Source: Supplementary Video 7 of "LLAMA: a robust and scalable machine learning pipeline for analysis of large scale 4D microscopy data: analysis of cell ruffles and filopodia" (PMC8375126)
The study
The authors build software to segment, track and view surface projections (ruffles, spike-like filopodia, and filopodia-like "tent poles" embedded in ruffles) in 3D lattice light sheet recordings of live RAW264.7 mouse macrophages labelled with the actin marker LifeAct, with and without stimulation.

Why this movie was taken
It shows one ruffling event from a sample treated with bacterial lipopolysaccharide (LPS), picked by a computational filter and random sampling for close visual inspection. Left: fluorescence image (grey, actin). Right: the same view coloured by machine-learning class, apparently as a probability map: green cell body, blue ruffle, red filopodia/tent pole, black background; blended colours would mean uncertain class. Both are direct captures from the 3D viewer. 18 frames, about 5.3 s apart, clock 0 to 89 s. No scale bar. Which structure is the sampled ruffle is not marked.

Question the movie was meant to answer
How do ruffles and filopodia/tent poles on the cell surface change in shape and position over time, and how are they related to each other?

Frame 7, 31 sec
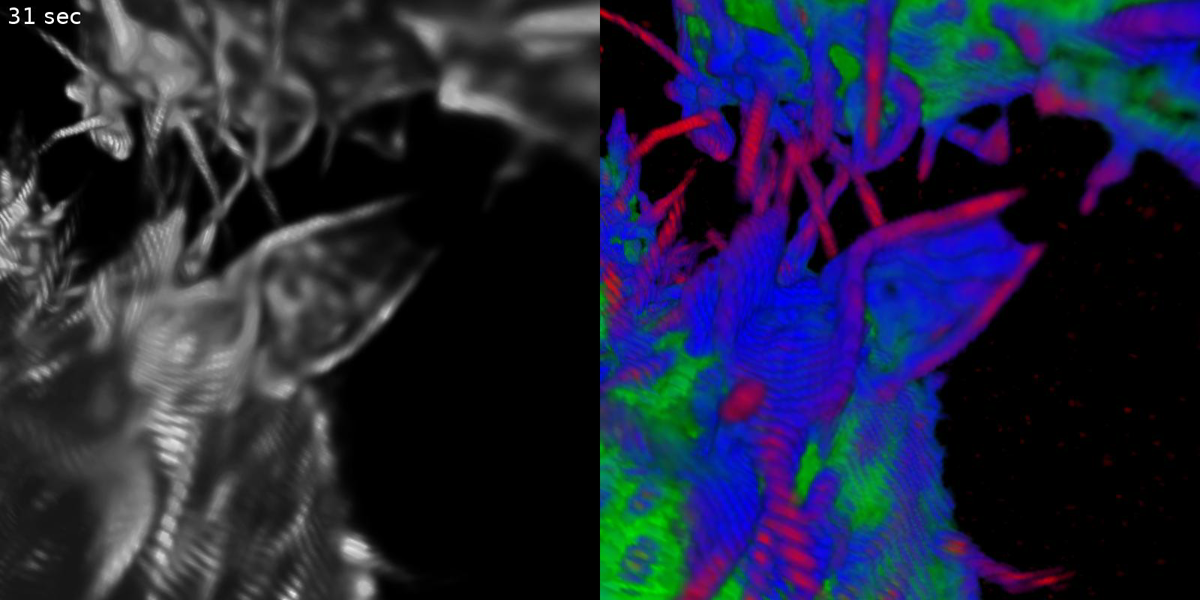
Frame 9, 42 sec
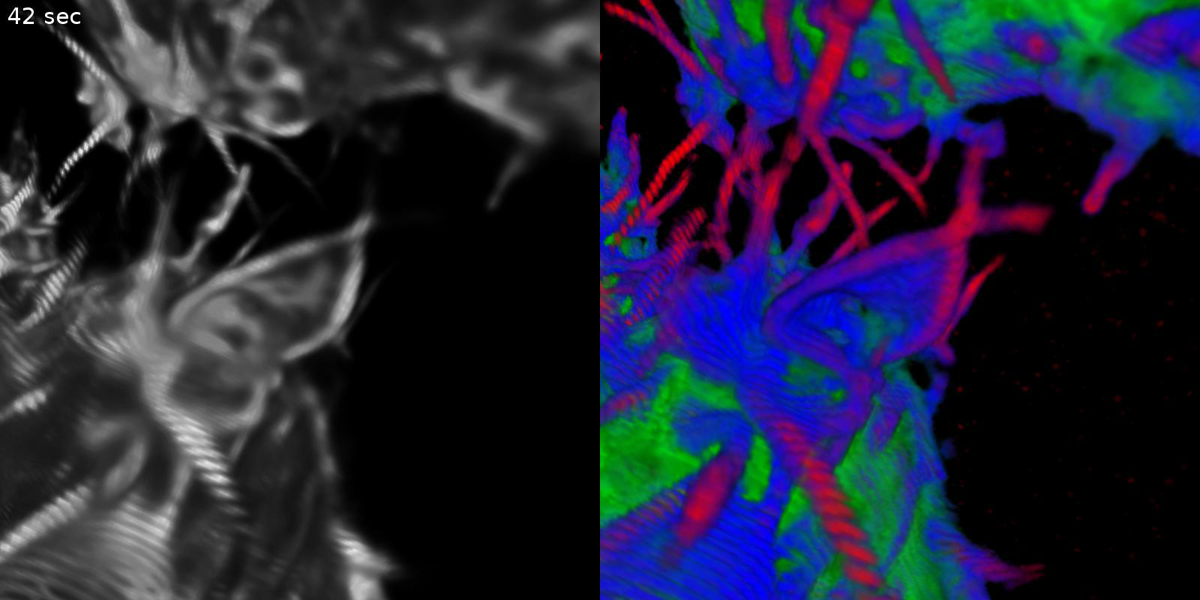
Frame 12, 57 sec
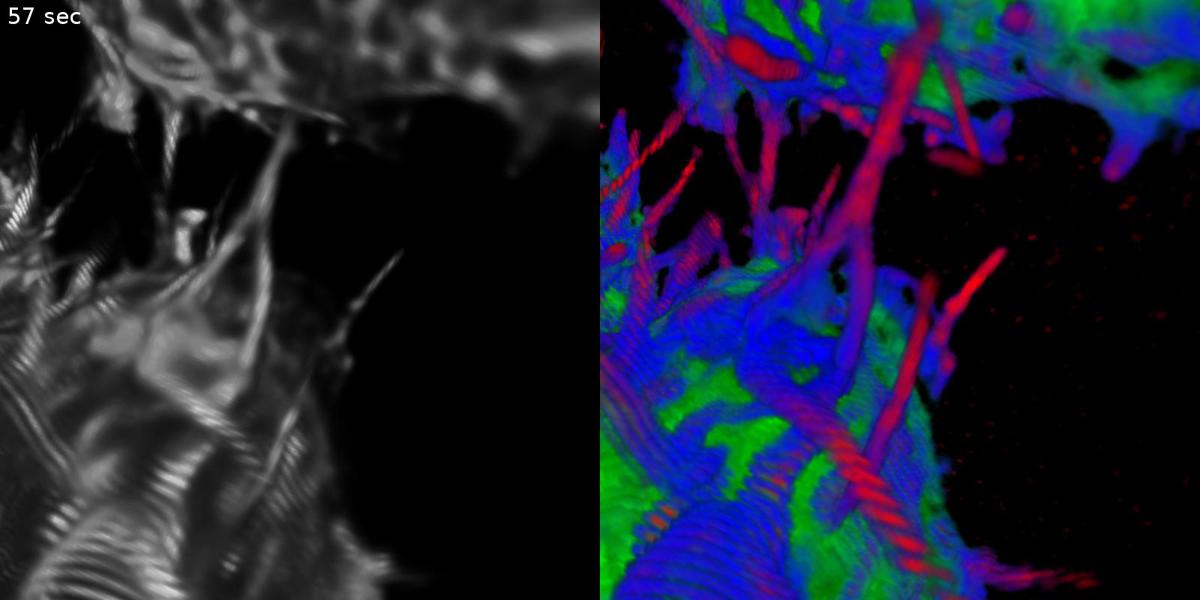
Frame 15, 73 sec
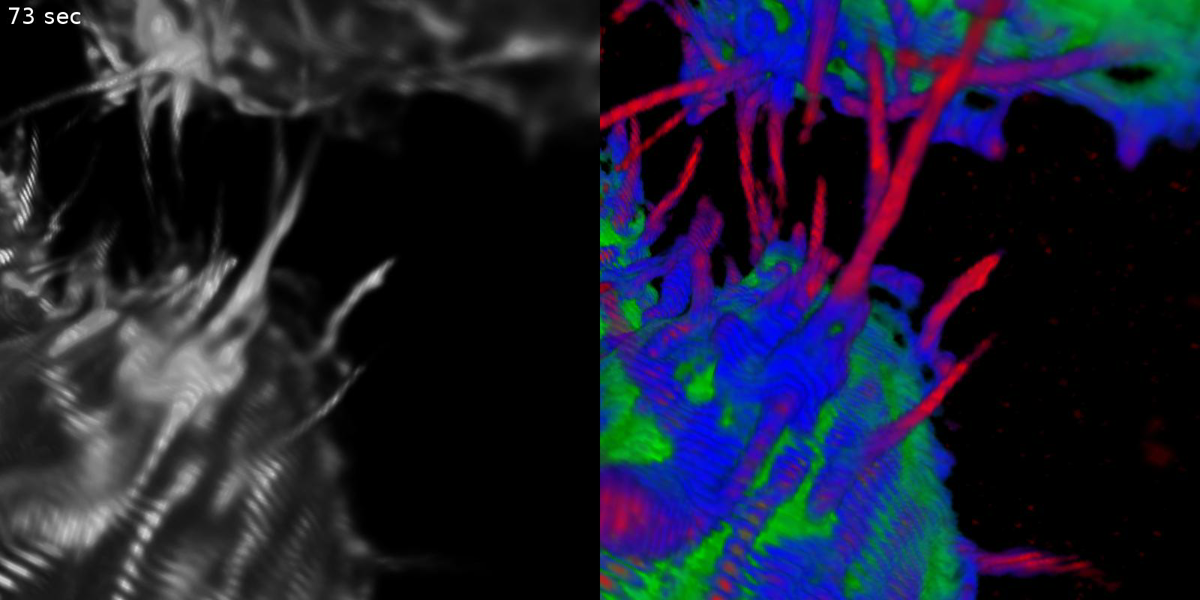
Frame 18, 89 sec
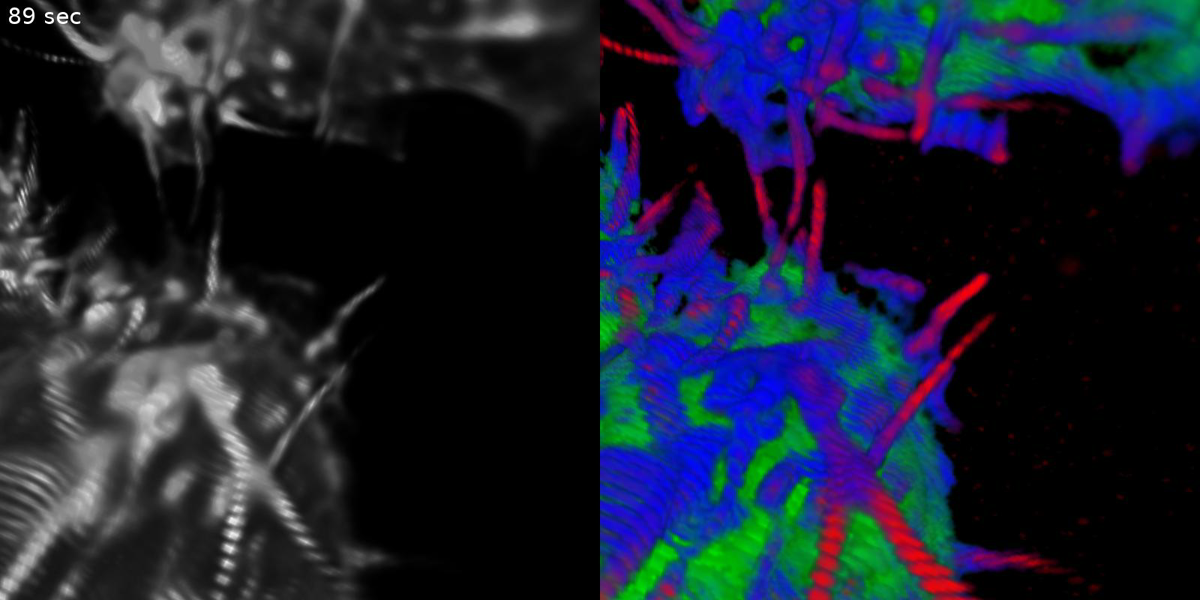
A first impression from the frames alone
Tent-pole crossover travels rootward while the tips part again: a scissoring crossover, not simple zippering. Seen: the poles meet at the tips (36 s), form an X (42-47 s), then an inverted Y (57 s). The joint then moves down to the roots (68-78 s) while a second spike separates from the shaft farther out. Established: tent poles crossing and twisting to constrict the veil have been reported in LPS-activated RAW264.7 cells (PMC11507850). Inference: simple lateral zippering should keep zipped parts together. Tips parting as roots close fits two stiff rods whose contact point slides, with the veil cinched below it. Whether this is rotation, sliding or projection is unresolved, and the second spike could be a neighbouring filopodium.

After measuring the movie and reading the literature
Two ruffle spikes cross, join, then part again
In one recorded event in a white blood cell, two spikes holding up a membrane sheet appear to cross near their tips, the place where they meet moves down to their bases over about 40 seconds, and two spike tips are then seen apart again, which may be the known twisting of such pairs.

Untested first: whether the two spikes touch, wind or slide needs the 3D volumes, which I do not have. The claim covers one event, and 0 of 3 usable sister movies shows the full sequence; Videos 5 and 6 show fragments only.

Macrophages stimulated with LPS raise membrane sheets between pairs of actin spikes, called tent poles, and are reported to twist the poles to close the sheet. Here one pair seems to show more: a crossing that travels down the poles while the tips come apart again.

That sequence is visible in both panels. The poles meet at their tips at 37 s, form an X at 42-52 s, an inverted Y at 57-63 s, and a short stem forked at its outer end at 68-78 s. Across nine detection settings the legs separate at y=213-228, 240 and 282-288 in frames 12-14, and are not separate at y≤345 in frame 16. The outer fork is unresolved in frame 12, then sits near y=140, 170-190 and 230 in frames 14-16. Automatic leg values for frames 11 and 15 were spoiled by neighbouring spikes. Hand-rooted traces agree, falling from 203 to 3 px. The same method resolves the separate poles of Video 4. Drift, saturation and repeated frames do not explain it.

The second spike is probably not rooted on the facing cell: at 84 s it and the main arm are gone together with no stub, while a two-armed V appears at the knot. But the vertical arm cannot be followed through frames 12-13, so a fresh spike from that knot remains possible.

Evidence on mechanism is mixed. Similar leg and arm angles at 42-52 s suit plain crossing rods. At 57 s the legs are open 43 degrees with no outer fork resolved, which suits winding or temporary adhesion better. Shaft width does not prove two rods, and projected pole length rises from 271 to 403 px, against constant-length sliding as far as it can be judged.

The wider process is known. The source reports rapid twisting in 9 of 10 sampled events, without saying whether this movie is one, and describes Video 7 as a pair emerging from a ruffle's hinge. No figure plots junction position, angle or tip separation. The original 2018 tent-pole paper was not available to me.

My judgement: probably known twisting (about 55%), seen with one kinematic detail that 3D tracing of many events would have to establish.

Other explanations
(a) Scissoring or sliding of stiff rods without winding (first reader): about 15%. For: equal-looking leg and arm angles in f9-11, tips apart later. Against: in f12 legs are open 43 degrees with no outer fork resolved along the shaft; rising projected length.
(b) Adhesive zippering, then peeling from the tips: about 15%. Fits the long single stretch that shortens from its outer end; does not itself explain the X. Irreversible zippering alone is disfavoured if the second spike is the same pole.
(c) Mainly projection, poles never touching: about 8%. Against: shared knot and joint disappearance at f17; not excluded.
(d) Second spike of f14-16 is a different filopodium: about 7%. Rooting on the facing cell is disfavoured (no stub at f17, generally brighter towards the shaft in f16); a new spike from the same knot remains possible.
(e) Class-map artefact: under 1%; fluorescence shows the same shapes.

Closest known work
Nearest, opened: PMC8375126 (source), same events; reports twisting of pole pairs, not junction travel or re-parting. Opened in passages: PMC11507850 (review), poles converge, cross over and twist to collapse the veil, citing Condon et al. 2018, which my searches did not return and I did not read. PMC8355319, discusses tent-pole twisting, sees tentpole-like extensions in RAW264.7 but none in bone-marrow macrophages; no junction tracking in those passages. PMC8960877, single filopodia twist and rotate; not a pair in a ruffle. PMC5478281, axon shafts zipper, unzipper, entangle or cross; mechanical analogue only. PMC9630563, searched inside, nothing on tent poles. What is left as new: the time course of the junction and re-opened tips in one event.

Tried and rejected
Shaft width as a test for two joined rods: not decisive. Constant pole length as a test of sliding: came out against it or confounded by hand-set roots, view and hidden tips. Winding number: not measurable in one projection. Contact lengths from traces on the single shaft are not independent, since both paths were drawn onto it; row-wise peaks were used instead. Automatic leg junction in f11 and f15 discarded as contaminated by neighbouring spikes. Drift, saturation, repeated frames rejected.

